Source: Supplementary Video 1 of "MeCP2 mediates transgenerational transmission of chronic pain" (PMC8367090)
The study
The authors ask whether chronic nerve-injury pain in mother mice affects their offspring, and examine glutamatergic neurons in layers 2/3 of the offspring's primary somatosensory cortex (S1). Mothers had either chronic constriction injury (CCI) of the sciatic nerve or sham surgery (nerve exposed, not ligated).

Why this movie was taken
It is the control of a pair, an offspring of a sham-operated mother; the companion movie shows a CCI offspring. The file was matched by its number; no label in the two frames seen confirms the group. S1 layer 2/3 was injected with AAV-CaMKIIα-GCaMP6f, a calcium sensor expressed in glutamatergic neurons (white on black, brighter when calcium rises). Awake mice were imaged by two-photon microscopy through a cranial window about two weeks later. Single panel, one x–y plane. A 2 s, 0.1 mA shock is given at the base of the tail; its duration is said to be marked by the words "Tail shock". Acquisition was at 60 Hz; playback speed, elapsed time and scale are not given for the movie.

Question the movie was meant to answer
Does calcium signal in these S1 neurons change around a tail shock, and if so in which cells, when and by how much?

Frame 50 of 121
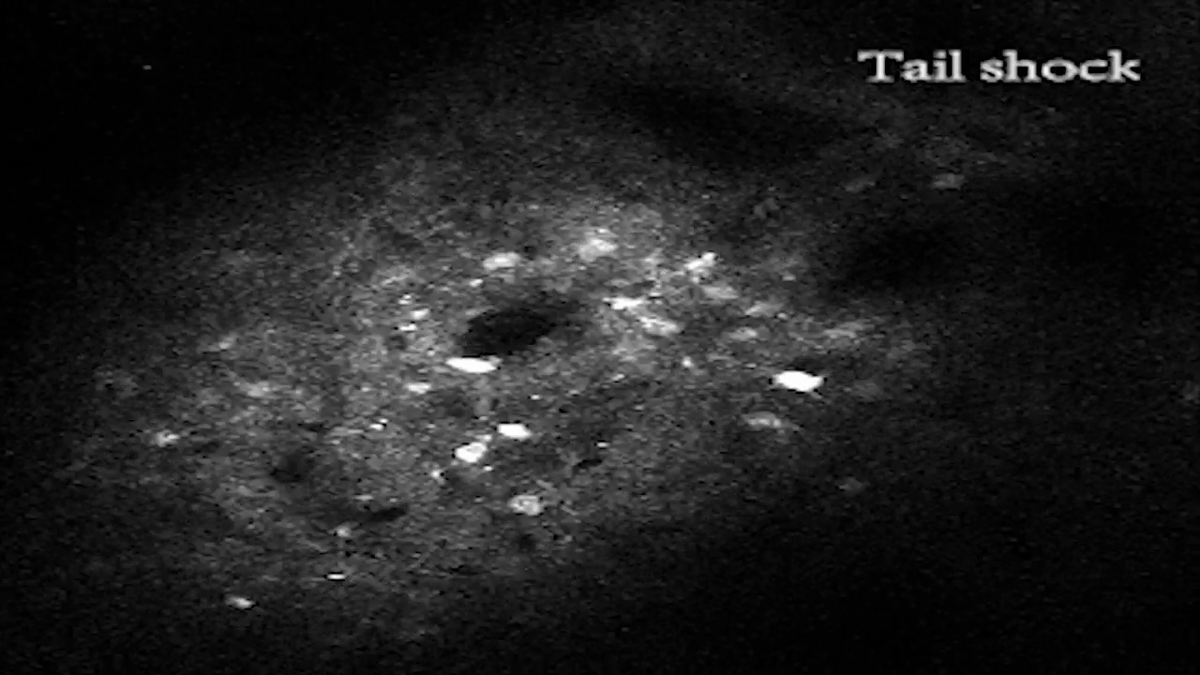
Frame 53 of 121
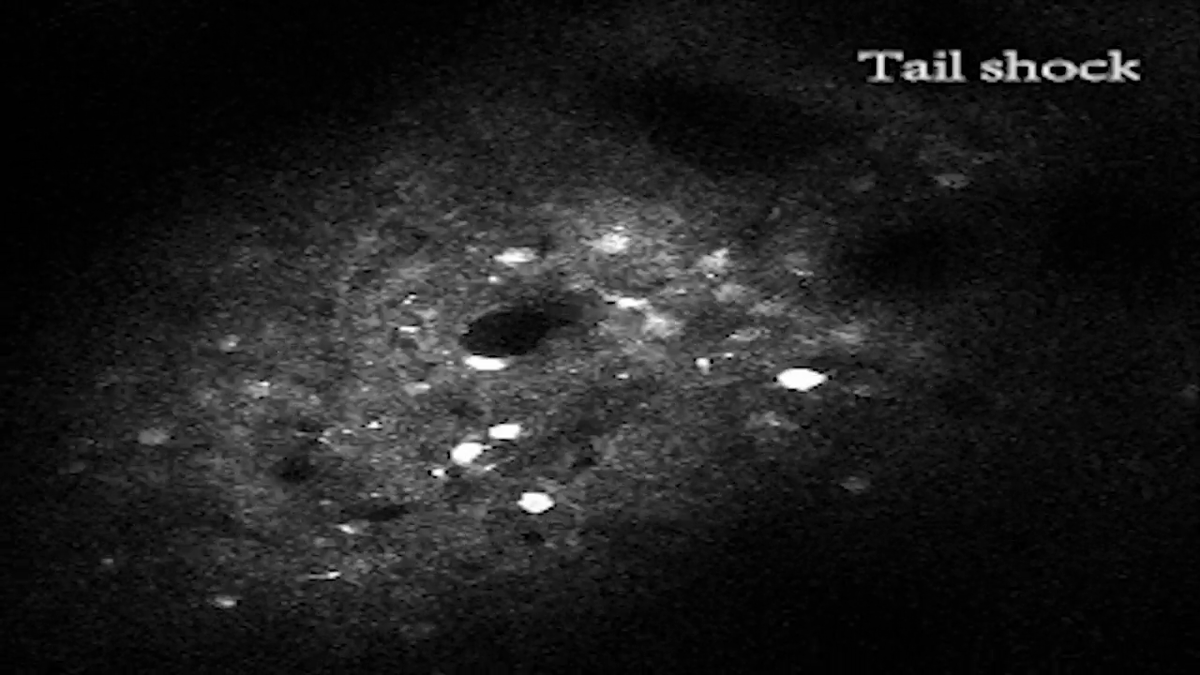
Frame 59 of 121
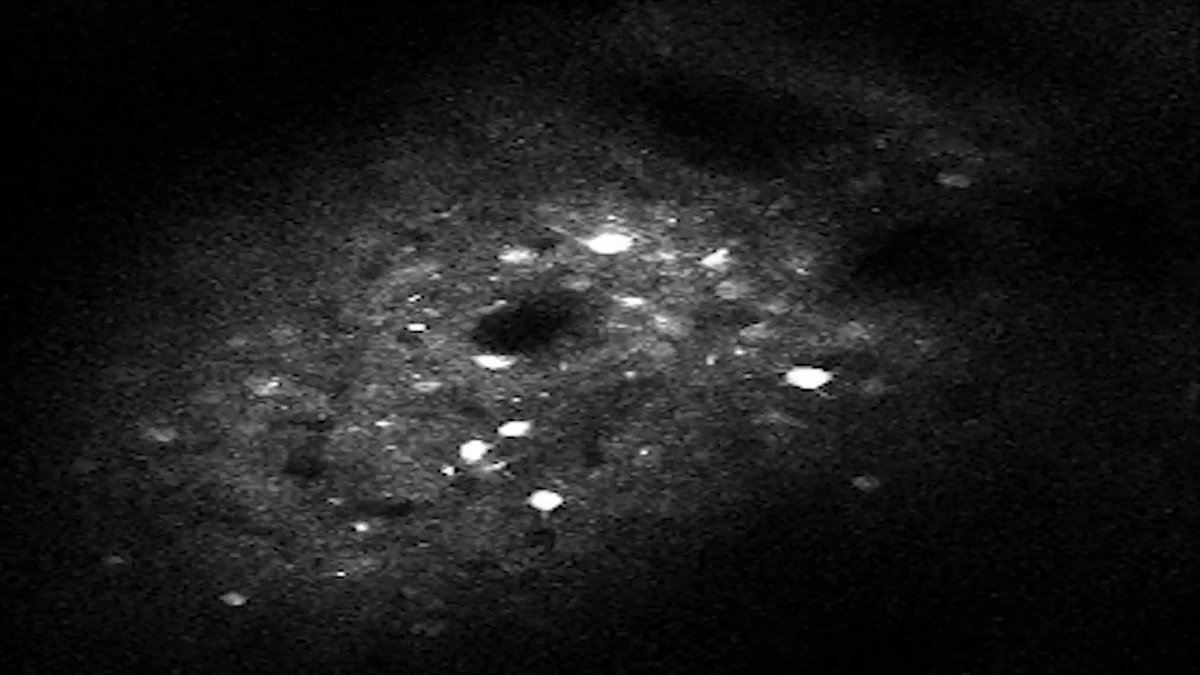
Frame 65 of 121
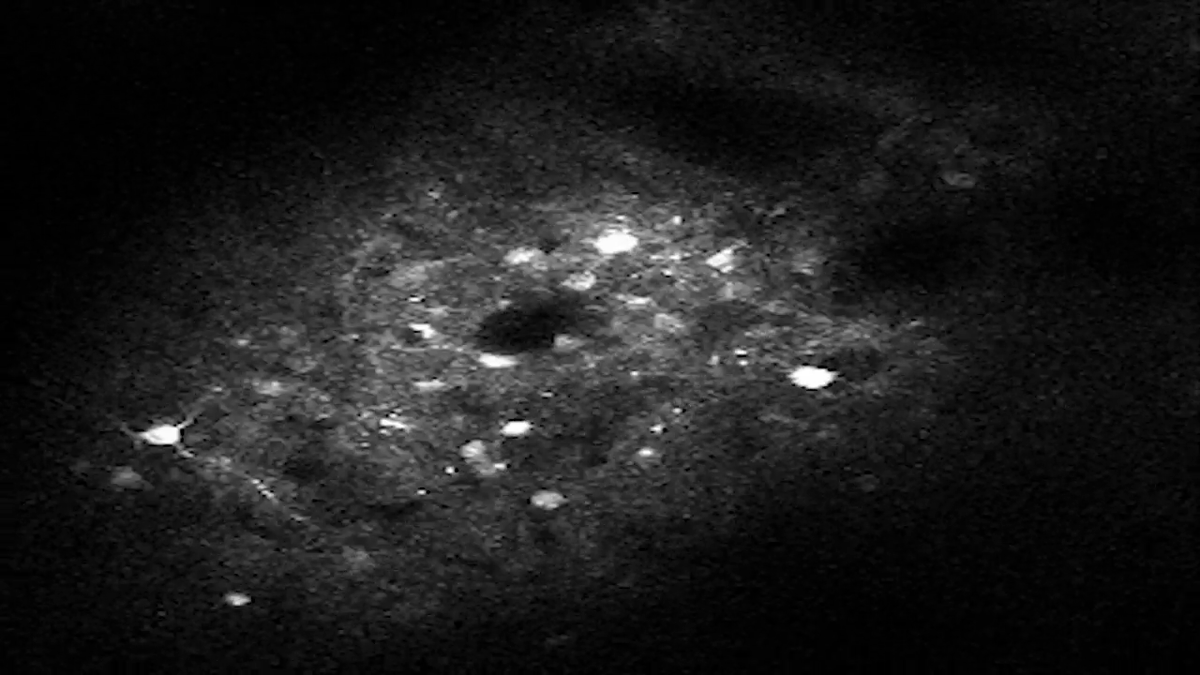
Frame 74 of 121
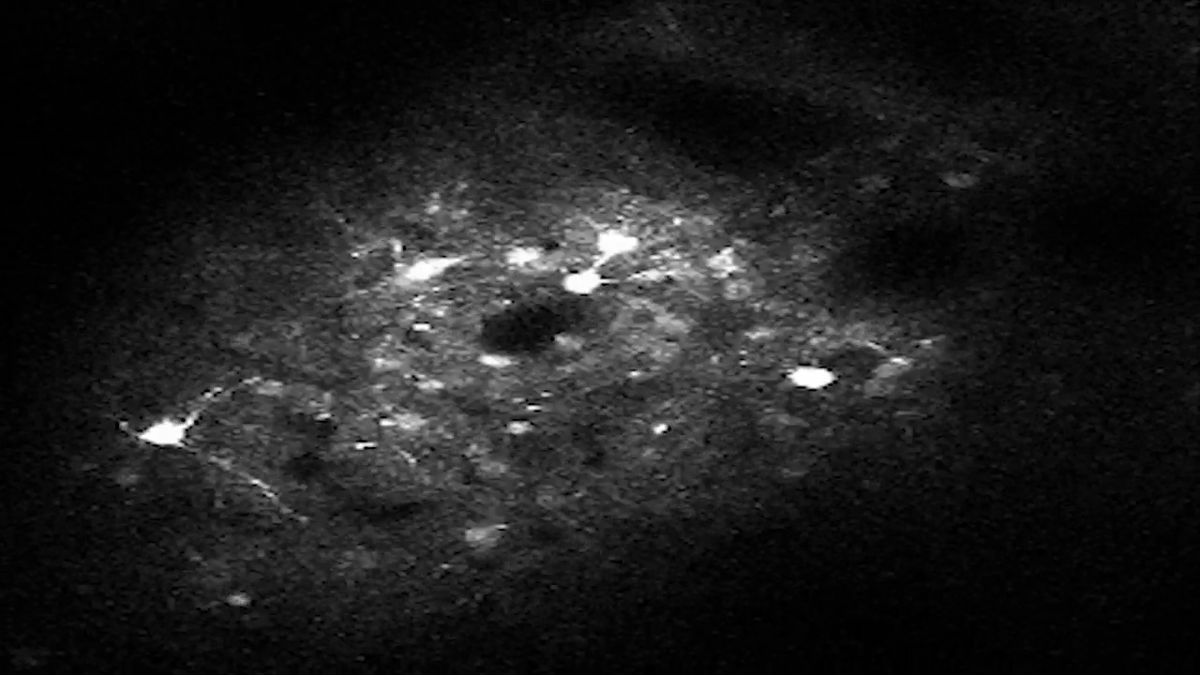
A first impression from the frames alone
Two neighbours silent before the shock become active together during it, then together again after it. Seen: neither cell is a clear soma in frames 1-48. Both brighten in frames 50-53, dim by frames 71-78, return in the same step (frame 80), stay solid white to about frame 105 and fade by frame 119. Stubs and puncta beside the upper cell also come back in frames 85-102. The third neuron, close to the upper one, joins only the first round. Inference: a small co-active group recruited around the shock and re-engaged afterwards, through shared input or mutual excitation. Matching reactivation after an aversive event could be an early trace of it. Against this, tissue movement overlaps the first round, and one trial cannot show that the pairing exceeds chance.

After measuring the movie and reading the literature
Two neighbouring neurons light up together, twice
Two nearby neurons in a mouse's touch cortex stay dark before a tail shock, light up almost together around it, dim, and light up together again when no other measured cell does, but one pair in one trial cannot show whether this is shared input, a movement effect, chance or a trace of the shock.

What is seen: one pair of neurons below the vessel, in one trial. Both are dark before frame 47, brighten over frames 47-53, dim by frame 77, and return in one step at frame 80. They hold a plateau to about frame 104 and fade. At frame 80 they rise by 119 and 107 grey levels; the next of 101 spots rises by 12. Their match is first of 1225 pairs, whole traces (0.977) and step changes (0.904), and stays first when the white plateaus are clipped away. It is not identical: one leads in round one, the other fades first in round two.

What cannot be tested here: cause. There are no sham trials, no repeats, no movement record and no calcium-independent marker.

The evidence on chance is split. In 3000 circular shifts no other pair matched as well, but for a chosen pair in 40 images the lowest P is about 2.5%, and the pair was picked after looking. Counting double onsets is weaker: three spot pairs share two onsets, against 1.1 to 1.7 expected (P=0.08 to 0.23), and stricter settings give P from 0.036 to 0.57. The field was busy beforehand, with 21 of 50 spots active before the shock, and the third neuron of round one had fired at frame 23.

The evidence on movement is also split. The tissue steps sideways at frames 47 and 80, and most of the pair's rise falls in steps with jumps of 5 pixels or more (P=0.026, the floor). The link disappears at 6 pixels, and only 2 of 50 spots show it. Focus is unlikely for round two: texture and vessels show no matching change, and the pair fades while the tissue is still. Round one is more exposed, as texture similarity drops at frame 47.

The CCI movie is one near-global burst and offers no fair repeat. The paper's sham panels, apparently the same field at other times, do not show the lower cell. Figure 2F's time axis suggests the movie label outlasts the 2 s shock, so "during" is uncertain.

The paper reports averages and single-cell traces, not pairs. Recurring co-active L2/3 groups are known from visual cortex. I judge this a real event, most likely shared drive, and an unreported example of a known kind; a memory trace is possible but unsupported.

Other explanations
1. Chance overlap of slow transients in a busy field, about 28%. For: 21 of 50 active spots are active before the shock. Counting double onsets does not clearly beat chance: the pair is 1 of 3 spot pairs sharing two onsets within one image (expected 1.07 uniform, P=0.08; 1.66 onset-weighted, P=0.23); at stricter settings 1 pair is seen where 0.04-0.8 are expected, P from 0.036 to 0.57. Against: the trace match itself.
2. Shock-specific group re-engaged as an early memory trace (the reader's stronger reading), about 6%. For: silent before, on around the shock, on again. Against: one trial, no sham trial, about 11 baseline images, the first partner fired before the shock, and L is not seen in the Fig. 2D shock panel.
3. Movement in depth bringing both cells into focus, about 7%. For: local dark-texture similarity falls to 0.36 between frames 44 and 47, so round 1 onset is exposed to it; onset steps overlap jumps. Against: similarity 77-80 is 0.75, like its neighbours; the pair fades in frames 107-119 with vessels still; no other spot rises at frame 80. No z-stack or marker, so not fully excluded.
4. Direct mutual excitation, about 4%: not separable from common input at this sampling.
Repeated or spliced footage: no sign beyond triplet holding.

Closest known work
Nearest: PMC8376248 (opened). L2/3 visual cortex neurons of awake mice form co-active ensembles in spontaneous and evoked activity, beyond circular-shift controls, recurring over minutes to weeks; some cells follow locomotion. Same: small groups recurring together. Differs: visual cortex, many events, no shock. What is left as new: one S1 pair around a tail shock, re-firing when no other measured spot rises.
PMC6565743 (opened): L2/3 barrel cortex shows sustained activity with running and touch; about 30% respond at run onset. Same: sustained, movement-related. Differs: no pairs, no shock.
PMC9974100 (opened): synchronized S1 activity in neuropathic mice. Differs: injured animals, global events.
PMC10580357 (opened): painful tail heat raises S1 frequency and synchronization, also before injury. Differs: population averages, no re-firing.
PMC6370338 (abstract only): POm input evokes fast and delayed depolarization in S1 L2/3.

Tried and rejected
Corrections to my first version: it said the CCI movie had fewer shared onsets than expected; the count is 18 against 12.3, not significant. It also judged 3 shared pairs against P of at least one; the right figure, P of at least three, is 0.08 uniform or 0.23 weighted. Its circular-shift P of 1.2% lies below the real floor of about 2.5%, because only re-alignment of the pair itself reaches the value.
Whole-field rigid registration alone: replaced by vessel tracking, as tissue moves within a scan at frame 44.
First double-onset test missed L through its reset threshold; redone.
Label detector failed for the CCI movie; corrected in a check.
Clipping, shared neuropil and the mean of the other cells as the source of the correlation: r stays 0.97-0.98 after each.
Bleed-through and repeated footage: rejected.

